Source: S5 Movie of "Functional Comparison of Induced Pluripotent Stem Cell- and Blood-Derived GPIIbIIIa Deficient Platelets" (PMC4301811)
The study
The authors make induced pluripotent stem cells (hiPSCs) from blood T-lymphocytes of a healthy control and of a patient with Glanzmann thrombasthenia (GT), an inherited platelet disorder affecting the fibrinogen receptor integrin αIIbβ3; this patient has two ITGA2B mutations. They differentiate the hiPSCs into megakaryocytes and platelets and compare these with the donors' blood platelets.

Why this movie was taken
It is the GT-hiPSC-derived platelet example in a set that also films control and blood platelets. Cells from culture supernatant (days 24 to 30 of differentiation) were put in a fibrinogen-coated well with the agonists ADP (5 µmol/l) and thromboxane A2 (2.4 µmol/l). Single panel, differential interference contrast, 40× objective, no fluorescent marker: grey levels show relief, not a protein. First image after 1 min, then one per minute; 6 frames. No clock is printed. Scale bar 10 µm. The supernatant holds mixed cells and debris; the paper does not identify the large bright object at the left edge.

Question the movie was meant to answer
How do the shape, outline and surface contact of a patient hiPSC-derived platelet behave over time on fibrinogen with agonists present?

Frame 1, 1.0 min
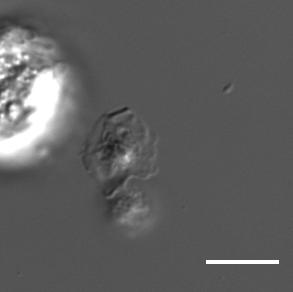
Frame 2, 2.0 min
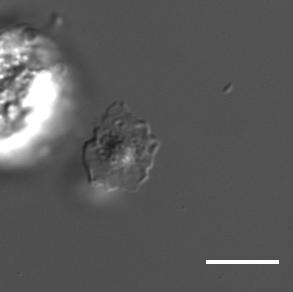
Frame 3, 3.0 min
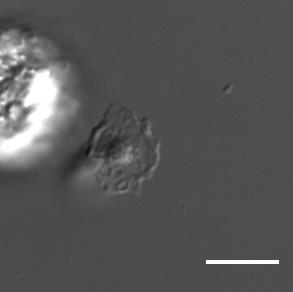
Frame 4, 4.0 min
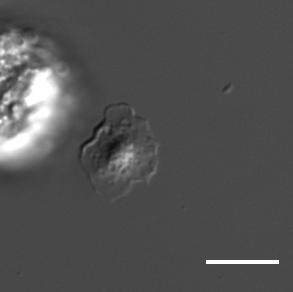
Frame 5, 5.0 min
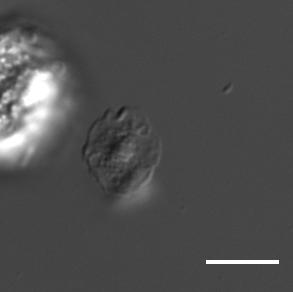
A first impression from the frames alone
The out-of-focus appendage swings to one side of the lower margin, vanishes, then appears on the other side while the platelet centre stays put. Seen: the blurred structure moves along the lower margin toward the large cell from 1 to 3 min. It is not visible at 4 min, reappears near its starting sector at 5 min and moves the other way by 6 min. This does not look like simple one-way travel around the perimeter. Inference: two readings fit. A lobe hinged or tethered near the lower margin could swing above the focal plane, passing out of view or folding over the platelet at 4 min. Alternatively, separate dorsal ruffles or blebs could arise in turn from a weakly held sector. Confinement to the lower half of the perimeter suggests a local hinge or weak contact rather than random peeling. Identity across frames is not secure at one-minute sampling.

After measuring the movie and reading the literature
A blurred body probably drifts across a platelet
In one movie of a patient's stem-cell-derived platelet, a blurred object changes place every minute and, when it leaves the lower edge at 4 minutes, probably lies over the platelet's middle; a loose or weakly stuck neighbouring cell or fragment is likelier than a hinged platelet flap, but one frame per minute cannot prove it.

Tests that would decide the matter cannot be run: the file has six frames one minute apart, one focal plane and no dye. Whether one body persists, and whether it is attached, is therefore untested. This is one platelet in one movie.

What is seen is simple. The stage is steady to 0.25 px and the platelet's central relief stays within about 4 px. A defocused body lies below the platelet at 1 min, to the left at 2-3 min and to the lower right at 5-6 min. At 4 min the lower margin is empty (0.066 against 0.27-0.57), as the reader said.

'Vanishes' is probably too strong. At 4 min the platelet centre becomes much stronger: maximum 1.15 against 0.44-0.80 in the other five frames. Adding the body from another frame to the usual platelet relief explains 85-91% of that frame with a body weight near one, against 75% for the platelet alone scaled up. The body thus probably lies over the centre, which the reader's 'folding over' option also allowed. Two results speak against certainty. The pattern match is not specific, because DIC gives any lump a dark/bright pair: the platelet's own centre, widened 1.5 times, matches nearly as well (0.86 against 0.79-0.88). And fine texture at 4 min was not blurred. Thickening of the centre remains possible.

My preferred reading, about 0.6, is a separate cell or fragment, free or weakly stuck. A loose body in a control movie moves 3.25 um per min and changes focus (S3, one body); the steps here are 1.8-6.4 um. By eye, loose bodies also move in S6 and S7. This shows only that such bodies occur in this assay in both genotypes. Against a wholly free body, simulated diffusion at 37 C keeps it this close in 2-16% of paths, so loose contact or a tether is plausible. S6 shows one strand meeting a small cell beside a megakaryocyte, but no neck is visible here. A swinging lobe was seen in 0 of 5 other movies.

The nearest paper is the source itself. Fig 4A prints the 2 and 4 min frames without comment; the text reports loose attachment with subtle membrane movements and residual debris. What is left as new is the track of an unidentified bystander, which is of little biological interest. The practical point is a caution: the brighter centre at 4 min in Fig 4A may not be the platelet's own shape.

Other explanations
(1) Lobe or sister platelet held by an unresolved tether, about 0.2. For: stays close; lies against a notch in the margin at 1 min; the reader's own 'folding over the platelet' also predicts the 4-min overlay; in S6 a dark strand meets a small cell beside a megakaryocyte in frames 7-10 (one case). Against: no neck seen; if the overlay is right, it is not confined to one sector.
(2) Successive ruffles, blebs or balloons, about 0.12. For: the match test does not prove one identity; ADP or a thromboxane analogue can cause ballooning on fibrinogen (PMC5459805, a check, imaged at 1 h). Against: never two at once, similar size and contrast.
(3) At 4 min the platelet centre thickened and the body was elsewhere or out of focus; compatible with any of the above, about 0.3 for that frame. For: widened own-centre template matches at r 0.86, and fine texture is not lost. Against: variance explained of the excess is 0.59 against 0.59-0.72 for bodies, and it needs simultaneous thickening by chance.
(4) Stage drift or display scaling, about 0.02: fixed speck and normalised frames.
The first three and the best explanation sum with some overlap because (3) concerns one frame.

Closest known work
Nearest: PMC4301811 (source, opened) prints two of these frames and reports loose attachment and debris; what is left is only the minute-by-minute track of an unidentified body and the probable overlay at 4 min. PMC7281675 (opened): platelets on fibrinogen, DIC and interference reflection, tapping of filopodia every 5-10 s; same early weak contact, but part of the platelet and near the glass. PMC5459805 (opened): platelet ballooning on fibrinogen; fluorescence, 1 h. PMC5491521 (opened): confined Brownian motion of tethered bacteria; nanometre amplitudes. PMC7614665 (opened): barbell preplatelets; no swinging in the passages read. PMC13385270 (not opened): platelet tethers under flow.

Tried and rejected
Shape correlation as proof that one body persists: rejected, the platelet's own centre scores 0.74-0.83 against the bodies. Loss of fine texture at 4 min: came out against overlay (0.107 against 0.077-0.089). Conserved first moment: unusable, 3421-19725. DIC integration: streaked, picture only. Free-diffusion test: step sizes agree (2.9-7.3 um calculated at 37 C) but confinement is somewhat unlikely (2-16%); it cannot decide between free and tethered. Not possible with this file: z-stack, faster frames, membrane dye, flow test.

